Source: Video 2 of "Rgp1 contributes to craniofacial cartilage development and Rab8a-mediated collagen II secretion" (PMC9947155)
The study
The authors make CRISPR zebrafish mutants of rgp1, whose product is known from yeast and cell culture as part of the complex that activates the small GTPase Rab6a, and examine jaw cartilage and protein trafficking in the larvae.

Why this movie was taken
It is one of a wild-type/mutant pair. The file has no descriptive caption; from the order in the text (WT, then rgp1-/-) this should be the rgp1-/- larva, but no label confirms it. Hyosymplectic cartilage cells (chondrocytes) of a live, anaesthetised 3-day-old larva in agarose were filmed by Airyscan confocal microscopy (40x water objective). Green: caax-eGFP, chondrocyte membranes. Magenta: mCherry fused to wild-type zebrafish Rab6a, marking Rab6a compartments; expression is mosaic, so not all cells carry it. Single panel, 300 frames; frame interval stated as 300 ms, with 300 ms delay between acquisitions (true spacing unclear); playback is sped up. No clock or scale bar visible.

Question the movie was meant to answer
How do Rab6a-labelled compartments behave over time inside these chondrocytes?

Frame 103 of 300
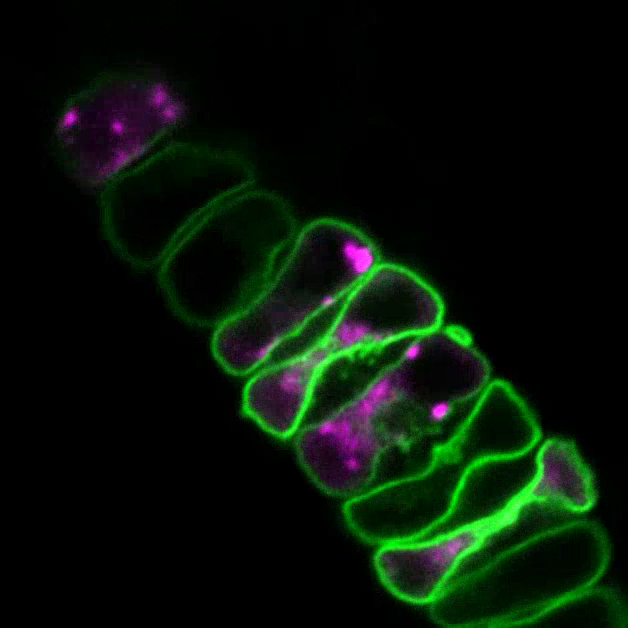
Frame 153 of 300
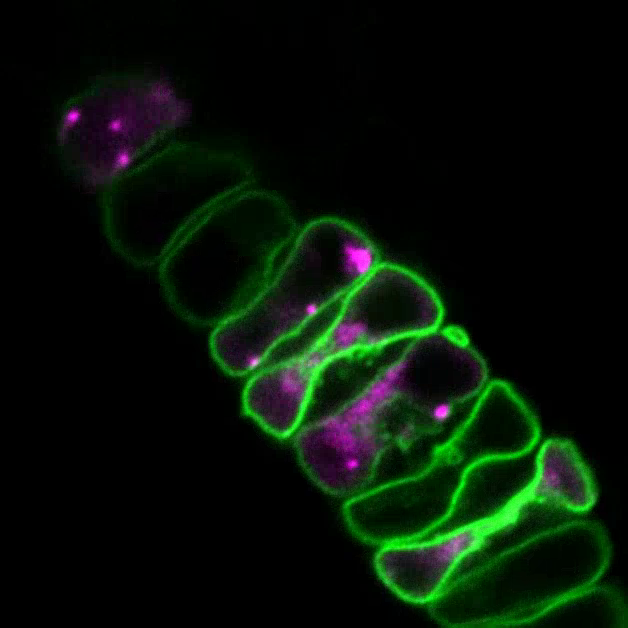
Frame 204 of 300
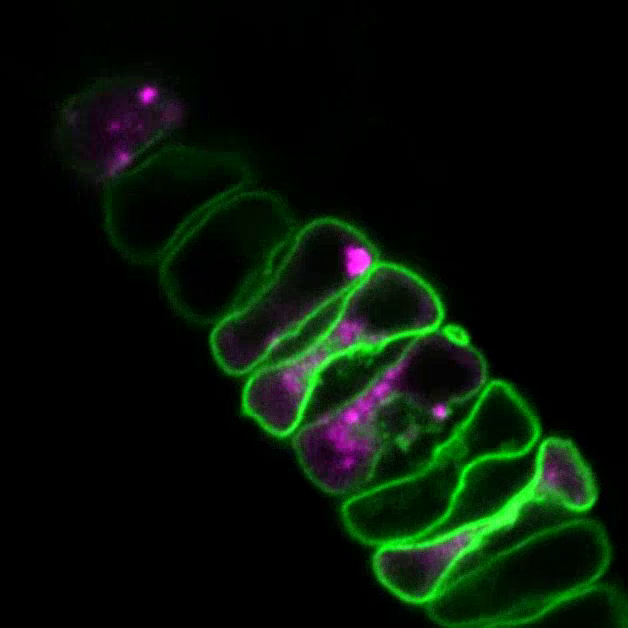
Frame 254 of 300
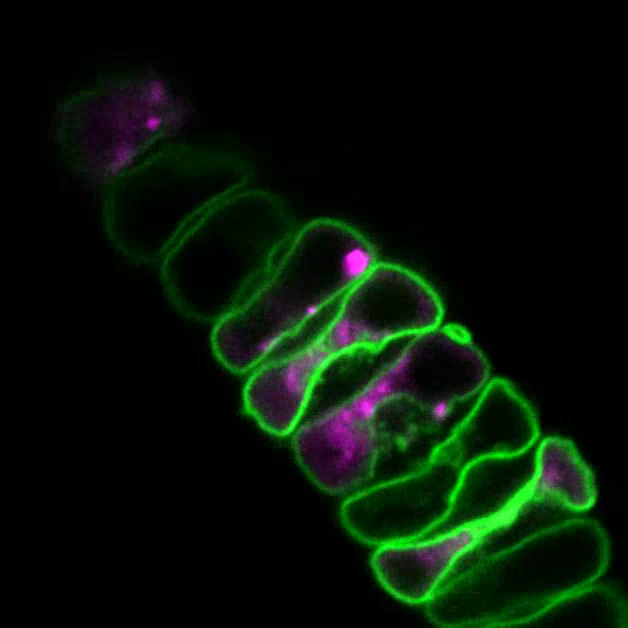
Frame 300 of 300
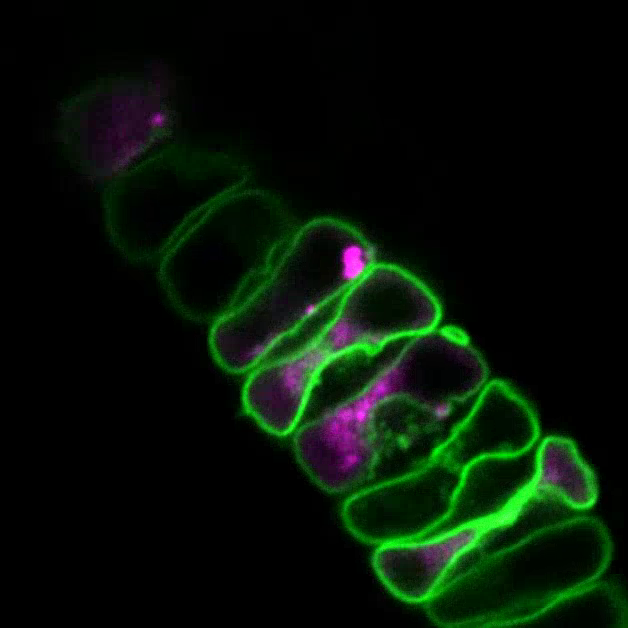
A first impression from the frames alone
A Rab6a punctum repeatedly reappears at almost the same margin site, suggesting a preferred docking place. Seen: a compact punctum occupies almost one spot at about frames 146-154, is almost absent at 163, is weak there at 180-188, is absent at 197-206, and is back at 214 through 300. Known: in cultured cells Rab6 carriers can be directed to preferred secretion sites. Inference: a cortical docking site that captures successive carriers would fit. One tethered body moving in and out of the optical section explains it almost as well. If it is a hot spot, chondrocyte secretion may be focused on a particular matrix-facing margin.

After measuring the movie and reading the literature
Cartilage Rab6a dot blinks at one cell edge
In one cartilage cell a Rab6a-labelled dot beside the cell edge disappeared or dimmed three times and each time came back close to where it was last seen; the film cannot tell one body moving in depth from new vesicles arriving.

The test that would settle this, following the punctum in depth or photoconverting it, cannot be run on a single-plane movie. What follows concerns one punctum in one cell, with three gaps and three returns.

Chondrocytes export much collagen, so a fixed place on the cell edge where Rab6a carriers repeatedly dock would matter. The first reader saw a punctum on one margin vanish and return and suggested such a place.

The blinking is real. After correcting about 2 px of drift, the spot fades at frames 108-127, 159-180 and 191-209 and returns each time within about 3 px of where it was last seen. Repeated frames and whole-field focus changes do not explain it.

The full record changes the setting. The punctum is present from frame 1. It rests at one place until 21, moves 23 px in four frames, rests until 55, moves back 13 px and rests until 106; those moves are followed without loss. It therefore uses at least three places, though 169 of 245 bright frames fall in one 12 px stretch.

What happens in the gaps is mixed. Through 159-180 a dimmer, broader spot stays in place and narrows as it brightens (sigma 4.8 to 3.7 px), as a body returning to focus would; a similar one appears at 124-127. But in 108-123 and 192-209 fits find no spot beyond what bare margin gives. One of three gaps therefore shows continuity throughout, and two do not. Flux also halves where the spot is dim, which loss of Rab6a could explain too.

For docking of successive carriers, one would hope to see arrivals. None of the three returns is preceded by an in-plane approaching spot within 60 px, and the same search does follow the known early move. Arrival from above or below remains untested.

In the wild-type movie, none of four hand-picked spots clearly vanished and came back to a tight position, so the behaviour is not shown to repeat. A movie-wide count of returns is inflated by threshold flicker and is set aside.

The source paper's Fig. 2 shows matching cells as its rgp1-/- example, reports shorter and slower Rab6a tracks, and follows a near-stationary punctum by a neighbouring cell's membrane. Rab6 hotspots and ELKS capture are known in cultured cells, with cargo evidence absent here.

I judge one sliding body moving in depth most likely, about 60%, with successive capture about 20%. The return is seen; its cause, and any secretion there, are untested.

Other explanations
(1) A cortical site capturing successive carriers, about 20%. For: 2 of 3 gaps are empty at the site; 169 of 245 bright frames lie in a 12 px stretch; cultured-cell precedent. Against: a search of every frame before the returns found no in-plane spot approaching from within 60 px in 3 of 3 returns, while the same search follows the known 136->113 shift (frames 196-211 also by eye); the punctum rests at three places, not one. Arrival from another depth is untested. No cargo or fusion marker.
(2) Rab6a coming on and off a fixed membrane body, about 12%. For: dimming in place at 159-190, halved flux. Against: broader when dim, and lateral slide at 124-130.
(3) Cell-local displacement moving several bodies, about 8%; may overlap with the best explanation. A second margin body jumps at 159-163 as this one dims. Hand-picked events: 3 of 5 coincide within 4 frames against 1.2 expected, p=0.05, suggestive only.
(4) Whole-field refocus, stage drift or splicing: not supported.

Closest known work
Nearest: PMC9947155 (source, opened): slow, short-range Rab6a puncta, one near-stationary by the membrane, in rgp1-/- chondrocytes. Left as new: only that one such punctum fades and returns close to the same place.
Nearest for the docking idea: PMC6605799 (opened, passages): secretion hotspots beside focal adhesions needing RAB6 and ELKS in cultured cells. Same: Rab6 and preferred cortical places. Differs: many cargo-marked exocytic events there; one unmarked punctum here.
PMC5474736 (opened, passages): Rab6 vesicles pause 5.4 s at melanosomes, ELKS-dependent. Differs: target organelle, cultured cells.
PMC7360120 (opened, passages): stationary ELKS1 captures mobile Rab6 cargo at nerve terminals.
PMC7710357 (opened, passages): Rab6 vesicles fuse near cortical microtubule attachment sites; no cartilage.
PMC5536392: search listing only, not opened.

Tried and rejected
Whole-field refocus, drift, duplicated frames: not the cause.
My first claim that a dim spot persists through most of the dark time: withdrawn. Averaged fits with spot-free controls support it for 159-180 and 124-127 only.
My first claim that wild-type spots do the same: withdrawn; 0 of 4 clean.
Movie-wide count of same-place returns: the first version missed the target's returns, failing its positive control. The looser version recovers all three: mutant 25 of 48 track starts against 19.1 by time-shuffling (5-95%: 15-23), wild type 30 of 55 against 24.6 (20-30). At least five mutant entries come from one spot flickering around the threshold (near 380,390), so this is not evidence for docking.
Coincidence with the second margin body: p=0.05 on hand-picked events, not claimed.

